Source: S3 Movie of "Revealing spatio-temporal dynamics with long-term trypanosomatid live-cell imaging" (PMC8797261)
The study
The authors confine Trypanosoma brucei, a highly motile flagellated parasite, in small liquid-filled wells cast in agarose, so that the cells can swim but stay near the imaging plane. They film them for up to 24 h and use this to study cell division.

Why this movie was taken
It is part of a set in which wells holding a single cell were followed to time divisions. The cells are the procyclic (insect-resident) form, strain Lister 427 carrying the SmOx system for inducible expression; no RNAi or drug is described for this experiment. Imaging is DIC (transmitted light) only, with no fluorescent marker, so old and new flagella are not labelled. One panel shows one square well, 100×100×5 µm, whose walls form the frame around the cells. 20×/0.8 NA air lens, one image every 10 min for 24 h (145 frames), no clock printed. Scale bar 20 µm. Cells move freely between frames.

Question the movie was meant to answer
When do the starting cell and its descendants divide, and how does the timing compare between the daughters of one division?

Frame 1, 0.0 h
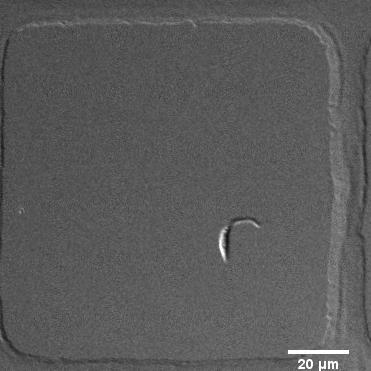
A single procyclic *Trypanosoma brucei*, the form that lives in the tsetse fly, is about to found a small family in its own well. A corset of microtubules under its membrane holds the long body in shape. One flagellum emerges near the posterior end, runs attached along the body and extends past the anterior tip, and its beat, usually travelling from tip to base, pulls the cell flagellum-first.

Known work shows that each cycle copies single-copy structures in order: a new flagellum grows beside the old one, the kinetoplast (mitochondrial DNA) and then the nucleus divide, and a furrow cuts lengthwise from the anterior end. The daughters therefore inherit different flagella, old or new, and may not be equally ready to divide again. The shallow well keeps the relatives together, so the movie can time each division and compare sisters, although without labels it cannot say which flagellum each received.

At the start the founder is alone and strongly bent. Its thicker part is probably the posterior and middle body, and the slender hooked part the tapering anterior with its flagellum, about 24 µm in all along the curve. I see no furrow or second flagellum, so it is not visibly in cytokinesis, but DIC at this resolution cannot place it earlier in the cycle.

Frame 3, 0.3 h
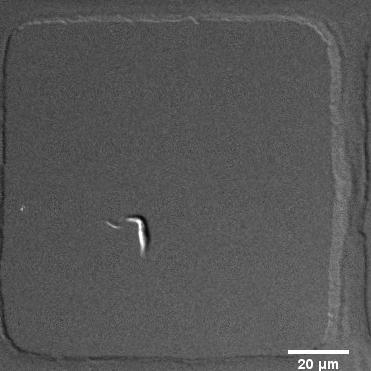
The founder is swimming and still on its own, with no division yet. Its body has moved about 35 µm, more than its own length, in each 10-minute step, first one way across the well and then back. These are minimum distances, because the path between images is unseen. The cell probably travels as its flagellum beats and changes heading when the wave pattern or the body's bend changes, perhaps with help from the walls.

The slender end takes a new shape each time, while the thick part stays a smooth rod that now bends almost at a right angle. That supports the earlier reading of the slender end as the anterior with its flagellum. The fragment beyond the bend is most likely the flagellar tip of this cell, joined by a stretch that DIC shows poorly at that angle or focus, not a shed piece or a daughter. Total length is still about 24 µm, with no furrow visible, so its cell-cycle stage remains unknown.

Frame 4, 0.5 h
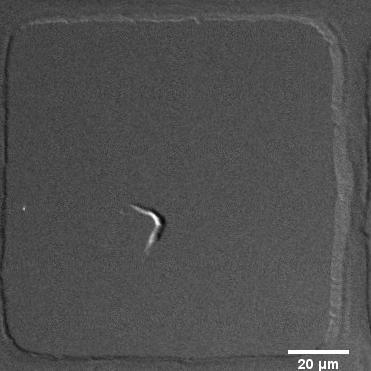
The founder is still alone and undivided, and its body has flexed into a new shape while ending up only about 5 µm from where it was. That is far less than the earlier steps, but it need not mean the cell slowed: procyclic trypanosomes typically swim several micrometres per second, so it could have crossed the well and returned between images. It could also have tumbled in place, as trypanosomes do when the flagellar wave becomes irregular or reverses.

The body now bends nearer its middle, in a rounder curve, with both ends tapering. The microtubule corset is evidently flexible enough to bend under the beating flagellum while preserving the slender form. The separate-looking thread is no longer distinct, and nothing similar lies elsewhere in the well, which favours a flagellar tip now hard to resolve over a shed piece or daughter. The visible length, about 22 µm, gives no evidence of growth, and I see no furrow.

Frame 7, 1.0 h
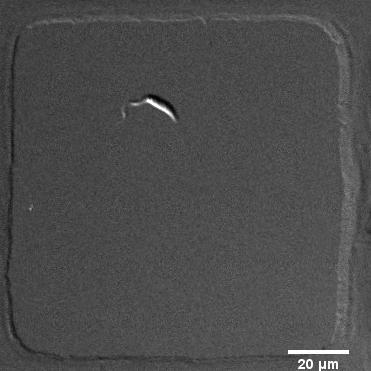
The founder is still a single, actively swimming cell. It reached one wall of the well, crossed most of the way back (about 75 µm between two images), then ended only about 7 µm from there but facing nearly the opposite way. A live flagellum must be driving this. Even the longest step averages just over 0.1 µm per second, far below typical procyclic swimming speeds, so most of the path is unseen and the short last step says little about speed.

The slender anterior changes from one wavy curve to another while the thicker body holds a smooth arc, as expected if the flagellar wave bends the thin, flexible front more than the thicker, microtubule-braced body. The thread is again visible, in line with the slender end in each position, which strengthens its reading as this cell's flagellar tip. Length remains about 24–26 µm and I see no furrow. A new flagellum could already be growing beside the old one, but DIC would probably not show it.

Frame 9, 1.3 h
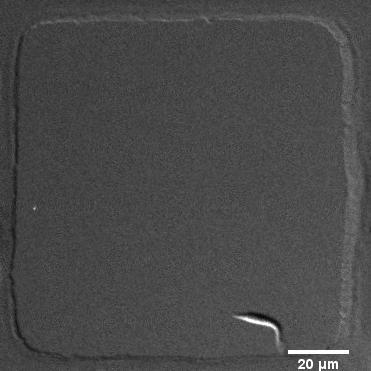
The founder is still swimming as one undivided cell. Its body ends up about 50 µm away and then another 40 µm on, bringing it to the well's far side. Its slender end now points at the wall and nearly reaches it. A flagellum-first swimmer should meet a wall this way, although one still image cannot show whether the cell is arriving or turning.

On the way, the slender anterior folds back beside the body in a hairpin, and the thread can be followed almost continuously into the thicker part. This is the best support yet that it is this cell's own flagellum and thin anterior. The fold probably reflects strong flagellar bending, perhaps during a turn.

Length remains about 23–25 µm, with no clear thickening, furrow or second free tip. Procyclic cells in culture commonly take roughly 8–12 h per cycle, so 1.3 h without division is unsurprising and does not reveal the founder's stage.

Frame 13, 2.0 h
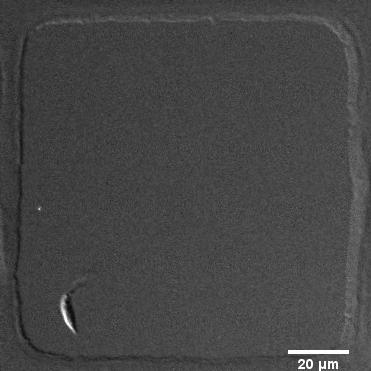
The founder is still swimming strongly as one undivided cell. It lingered near the wall it had faced, ending about 15 µm along it with its front folded back on the body. It then appeared about 75 µm away, crossed roughly 70 µm more, and finished about 25 µm further on in the opposite corner region. The fold near the corner fits a turn driven by strong flagellar bending, but similar folding recurs in open fluid as the front curls almost into a ring, so contact with a wall is not needed to produce it. The wall may still redirect the cell.

In the ring the slender anterior joins the thick body almost continuously; by 2.0 h it is again a faint thread leading from the body's end. The dim thread is therefore most likely the same anterior and flagellum, poorly rendered by DIC at some orientations or focus.

Its length is still about 24 µm, with no furrow or second free flagellar tip. Any duplication of the flagellum, kinetoplast or nucleus would probably be invisible here, so its stage remains unknown.

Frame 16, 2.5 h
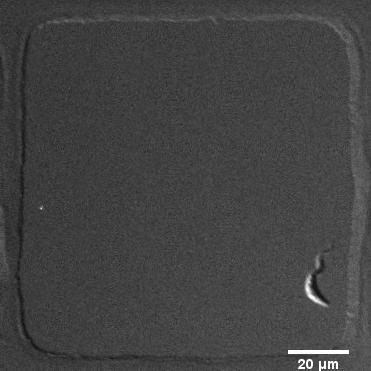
The founder is still swimming as one undivided cell. It moves about 20 µm, then about 60 µm across to the opposite corner region, and finally about 13 µm back out of it. In the corner its body bends strongly and the thin front is tucked beneath it. Ten minutes later the front points away along the side wall, so the cell has turned, probably through flagellar bending with some guidance from the walls. It also folds into a hairpin in open fluid on the way, so that bending does not require a wall.

By 2.5 h the anterior carries a short wave and thins into a fine flagellar tip. The narrow waist behind it should not be read as cleavage: trypanosomes cleave lengthwise from the anterior, and this looks like a sharp bend or twist where DIC contrast changes. Length along the curve is about 25–27 µm, too close to earlier values to show growth. I see no second free flagellar tip.

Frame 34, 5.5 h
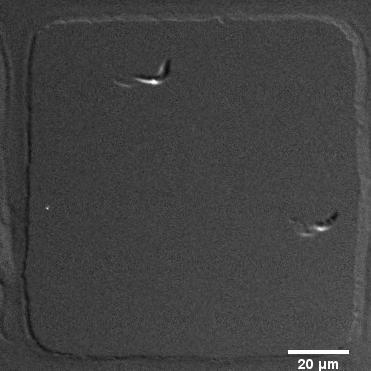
The founder has completed its first division. At 5.0 h it is still one body with one visible thin front. At 5.2 h it is a forked cell: a thick posterior carries two thin fronts that point apart, each ending in its own thread. The lengthwise cleft has therefore already opened from the anterior while the rear is still joined. By 5.3 h two separate cells lie about 35 µm apart, and by 5.5 h more than 70 µm apart, so at least one, and probably both, swam off at once under its own flagellum.

The founder must have been well into its cycle during the earlier notes, duplicating its flagellum, kinetoplast and nucleus out of view. In other procyclic cells the new flagellum's tip stays linked to the old one through most of cleavage and lets go only near the end, when a narrow bridge between the rears is all that holds the daughters (PMC4159584). The two parted tips at 5.2 h probably show that last stage, and the earlier link would explain why no second tip was seen before. A notch near the front at 4.0 h was gone by 4.5 h and was more likely a bend.

The forked stage fits within about 20 minutes. Each daughter has a thin end, with visible lengths at 5.5 h of roughly 22 and 18 µm. The shorter one's front looks doubled, probably folded, so length does not identify the old-flagellum daughter. Timing of the sisters starts at 5.2-5.3 h.

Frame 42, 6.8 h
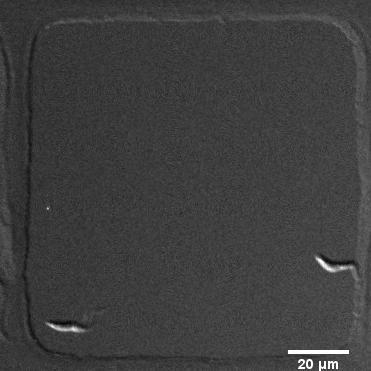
Both daughters are independent, strong swimmers and still undivided about 1.5-1.7 h after their birth, so each must have inherited a working flagellum. Whichever sister is which, both shifted at least about 50 µm between 5.7 and 6.0 h, ending only about 20 µm apart. Ten minutes later they were nearly 80 µm apart, and after closing in again they are now about 90 µm apart. These meetings look like chance encounters in a small well rather than attraction.

Each sister mostly shows one thin, flexible front, one of them now bent against the wall. This favours the earlier reading that the doubled front was a fold. Visible lengths overlap, at about 18–24 µm, so size does not separate them.

Because paths go unseen between images, individual identity cannot be carried forward with confidence. The two division times can still be compared as the count goes from two to three to four. Both sisters are probably early in their cycles, before or near the start of new flagellum growth, which DIC would not show.

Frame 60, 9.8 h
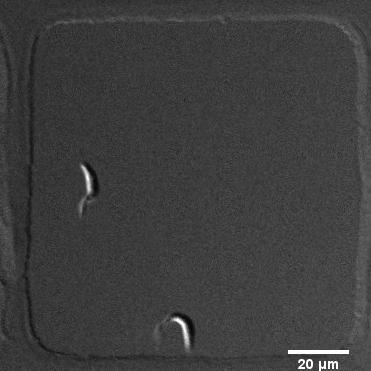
Both daughters are growing while they swim, and neither has divided by 9.8 h, about 4.5-4.7 h after the founder split. Two cells account for every view. Their median outline area in the image has risen from about 69 µm² just after birth to about 87 µm², roughly a quarter larger, and visible length has risen too. Bending and focus make single views unreliable, but the rise holds across many views. A growing cell extends its microtubule corset before it can make two bodies, so this fits progress through the cycle.

At 7.3 h they meet with their thick rears touching and their thin fronts pointing apart. That resembles procyclic sisters just before separation, when the rear of one is bridged to the side of the other (PMC4159584), but these cells were about 90 µm apart half an hour earlier, so it is a collision or a close pass. By 7.8 h they are again over 50 µm apart, showing no lasting adhesion.

At 9.3 h both have a smooth, arched body and a bent, thin front, with no furrow or clear second free tip. In other procyclic cultures, cells of this age have often begun building a new flagellum and replicating DNA, so the sisters may be entering that phase unseen. Their order of division remains open.

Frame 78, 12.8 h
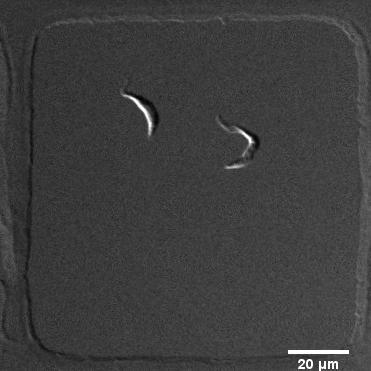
Both daughters are still growing and swimming as single cells at 12.8 h, about 7.5-7.7 h after the founder split, so neither has divided early. Each view holds only two bodies. Their median outline area has reached about 105 µm², some 50% above the newborn size and close to the founder's size shortly before it divided, which suggests that both are nearing division.

One sister is now a smooth arc, while the other is sharply bent with an uneven middle, about 27-30 µm along its curve. A cell with almost the same shape and texture appeared at 10.3 h, so this is more likely a bend or twist than a developing furrow, though I cannot be sure it is the same cell. At 12.3 h one sister looked lumpy with a hooked, almost forked end. A folded front would explain that, and a second flagellum is possible but unproven.

In other procyclic cultures, cells this old have often built much of a new flagellum and are approaching or completing kinetoplast and nuclear division. The sisters are probably in that phase, but nothing yet shows which will divide first.

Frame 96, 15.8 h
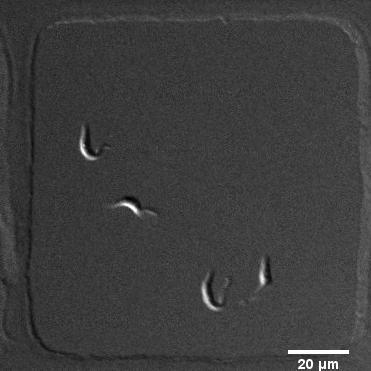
Both sisters have now divided, but at different times, taking the family from two cells to four. The count is two at 13.5 h. At 13.7 h one body has an extra thin thread and a doubled outline, probably late cytokinesis, and by 13.8 h there are three separate cells. Two are short (about 15-18 µm visible, outline about 65 µm² each) and one is long (about 27-31 µm, nearly twice the area), so the short pair are the new daughters and the long cell is the sister still to divide. The first sister's cycle took about 8.2-8.7 h.

The count stays at three until 14.3 h. From 14.5 to 14.8 h two short bodies lie joined near their thick rears, thin fronts pointing apart, in three successive images from different parts of the well, beside two free cells. In procyclic cells the last link joins the rear of one daughter to the side of the other (PMC4159584). The pair is therefore probably the second sister's daughters just before separation, although chance contact could mimic part of this. All four cells are apart at 15.0 h and again at 15.8 h.

Her cycle took about 9.0-9.8 h, so the sisters divided roughly 0.5-1.5 h apart. Unequal inheritance of flagella could cause a lag, but a population study found equal G1 length in old- and new-flagellum daughters (PMC6771564), so ordinary variation is just as possible. Without labels the movie cannot decide.

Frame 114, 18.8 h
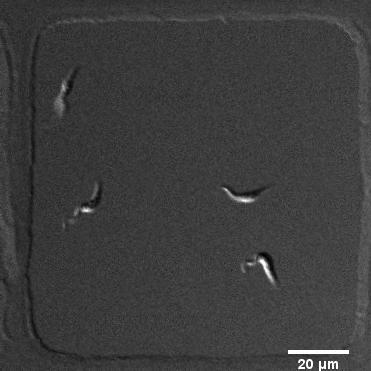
The four granddaughters of the founder are all swimming as single cells, and none has divided by 18.8 h. Every view is consistent with four bodies that keep changing position and bending, so each cell has an active flagellum. The first pair is now about 5.0-5.3 h old and the second about 3.8-4.5 h. In other procyclic cultures, cells this age are moving from G1 into DNA replication and starting a new flagellum, which DIC would not resolve. Their outlines have barely enlarged, from a median of about 71 µm² after birth to about 73-79 µm²; their mothers at the same age had reached about 85 µm². Visible lengths of roughly 17-20 µm cannot rank the four.

Two cells touch rear to rear at 17.3 h, and a pair lies touching or close in different postures until 17.7 h, but all four are well apart by 17.8 h and the count is unchanged, so these were chance contacts. They weaken posture alone as evidence for cytokinesis at 14.5-14.8 h, although the rise from three to four cells still shows that a division occurred.

If they repeat their mothers' cycles, the first pair should divide at about 22 h, and the second at about 23-25 h, perhaps after the film ends.

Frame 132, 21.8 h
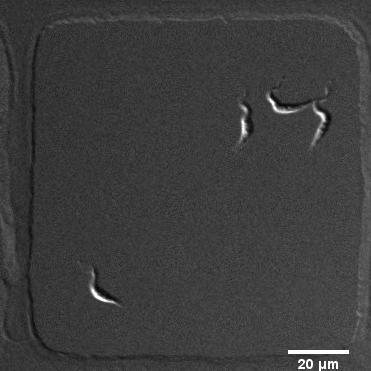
The four granddaughters are still swimming as single cells, and none has divided by 21.8 h. Four bodies account for every view. The first pair is now about 8.0-8.3 h old, approaching the 8.2-8.7 h the faster sister took in the previous cycle; the second pair is about 6.8-7.5 h old.

They are growing, but slowly. Median visible length is now about 21 µm, up from about 18 µm, and median outline area about 80 µm², up from about 71 µm² after birth. Their mothers at 7-8 h of age had already reached about 105 µm². Slower growth would delay division, so these cells may be earlier in their cycles than their age suggests. No furrow or clear second free tip is visible.

Two cells touch at 20.8 h and separate by 21.3 h. At 21.8 h the tapered posterior of one meets another's front, unlike sisters about to part, which are joined near their rears, so this too is probably a chance contact. Which granddaughter divides first remains open.

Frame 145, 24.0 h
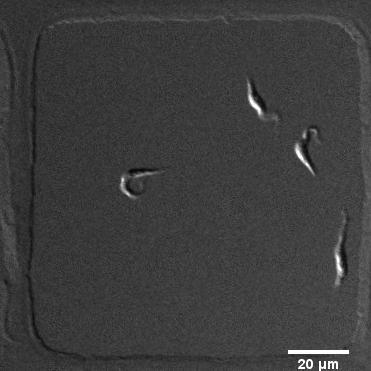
The four granddaughters are all still swimming and undivided when the film ends. Four bodies account for every view, and they keep moving and bending. The first pair is now about 10.2-10.5 h old, clearly beyond the 8.2-8.7 h their mother took; the second pair, at 9.0-9.7 h, could still match its mother's 9.0-9.8 h. Cycle length is therefore not simply passed on.

Slow growth accompanies the delay. Their median outline area is about 84 µm², whereas the previous generation had reached about 105-109 µm² in its last hour or two before dividing. Single views of larger bodies appear, up to about 107 µm² at 24.0 h, so one cell may be ahead of the others. Nutrient depletion or ageing of the medium in so small a well could slow growth, and natural variation could also contribute; active swimming argues against severe stress.

One lumpy body with a pale, broad posterior at 23.0 h could be late in its cycle or merely twisted; no furrow is clear. The movie thus times one pair of sisters, dividing roughly 0.5-1.5 h apart, and gives only minimum cycle times for the granddaughters.

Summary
A procyclic trypanosome swims by beating one attached flagellum, which bends its slender front far more than its thicker, microtubule-braced body. To divide, it must build a second flagellum, copy and separate its kinetoplast and nucleus, then cleave lengthwise from the anterior, so that each daughter can swim. Here only swimming, bending, body size, the last forked stage and cell number are visible; the internal steps are known from other work.

The founder swam as one body until 5.0 h, was forked with two thin fronts at 5.2 h, and was two separate cells by 5.3 h. Both daughters swam actively and grew by about half in outline area. One probably was in late cytokinesis at 13.7 h, and three cells were present at 13.8 h. The other probably was in late cytokinesis from 14.5 to 14.8 h, and four cells were apart at 15.0 h. All four granddaughters kept swimming, sometimes touching and parting, grew only a little, and were still undivided at 24.0 h. The founder was therefore filmed partway through a cycle of unknown age, its daughters through one complete cycle each, and its granddaughters through incomplete cycles.

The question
The movie answers the question partly. The founder divided at 5.2-5.3 h. Its daughters divided at 13.5-13.8 h and 14.3-15.0 h, so their cycles lasted about 8.2-8.7 h and 9.0-9.8 h, and they divided roughly 0.5-1.5 h apart. The sisters were therefore not synchronous. The evidence is the cell count: one forked cell at 5.2 h, two at 5.3 and 13.5 h, three at 13.8 and 14.3 h, four apart at 15.0 h, still four at 24.0 h. Both cycles are close to the 8.9 h used for a procyclic culture in other work, which also found equal G1 length in old- and new-flagellum daughters (PMC6771564). Without labels, the faster sister cannot be matched to either flagellum. The granddaughters' divisions were not reached, and one sister pair cannot establish a general rule.

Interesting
First, the older granddaughters remained undivided at about 10.2-10.5 h, although their mother needed only 8.2-8.7 h, and all four grew slowly: median outline area about 84 µm² at the end, against about 105-109 µm² in the previous generation before it divided. Cycles may vary naturally, or growth may slow in a confined, ageing medium. I am fairly sure of the delay and the smaller size but not of their cause. Longer films of many wells, varying well volume and refreshing medium, would separate these.

Second, cells folded their fronts into hairpins or rings in open fluid, as at 24.0 h. Strong flagellar bending may reorient them without a wall. The folding is clear; its role in turning is a guess. High-speed imaging could link wave reversals to turns, and dynein-arm mutants could test the cause.

Third, the end of cytokinesis may vary in length. The founder went from one visible front to two separate cells within about 20 minutes, whereas the second sister's daughters seem to have stayed joined in three images spanning 20 minutes. In another movie of this study, imaged every 15 s, a forked pair stayed attached for at least 13 minutes. In procyclics a narrow bridge is the last link (PMC4159584), and swimming may help to break it. Confidence is low, because chance contacts look similar. Membrane and flagellar markers, imaged every few seconds near division, would test it.

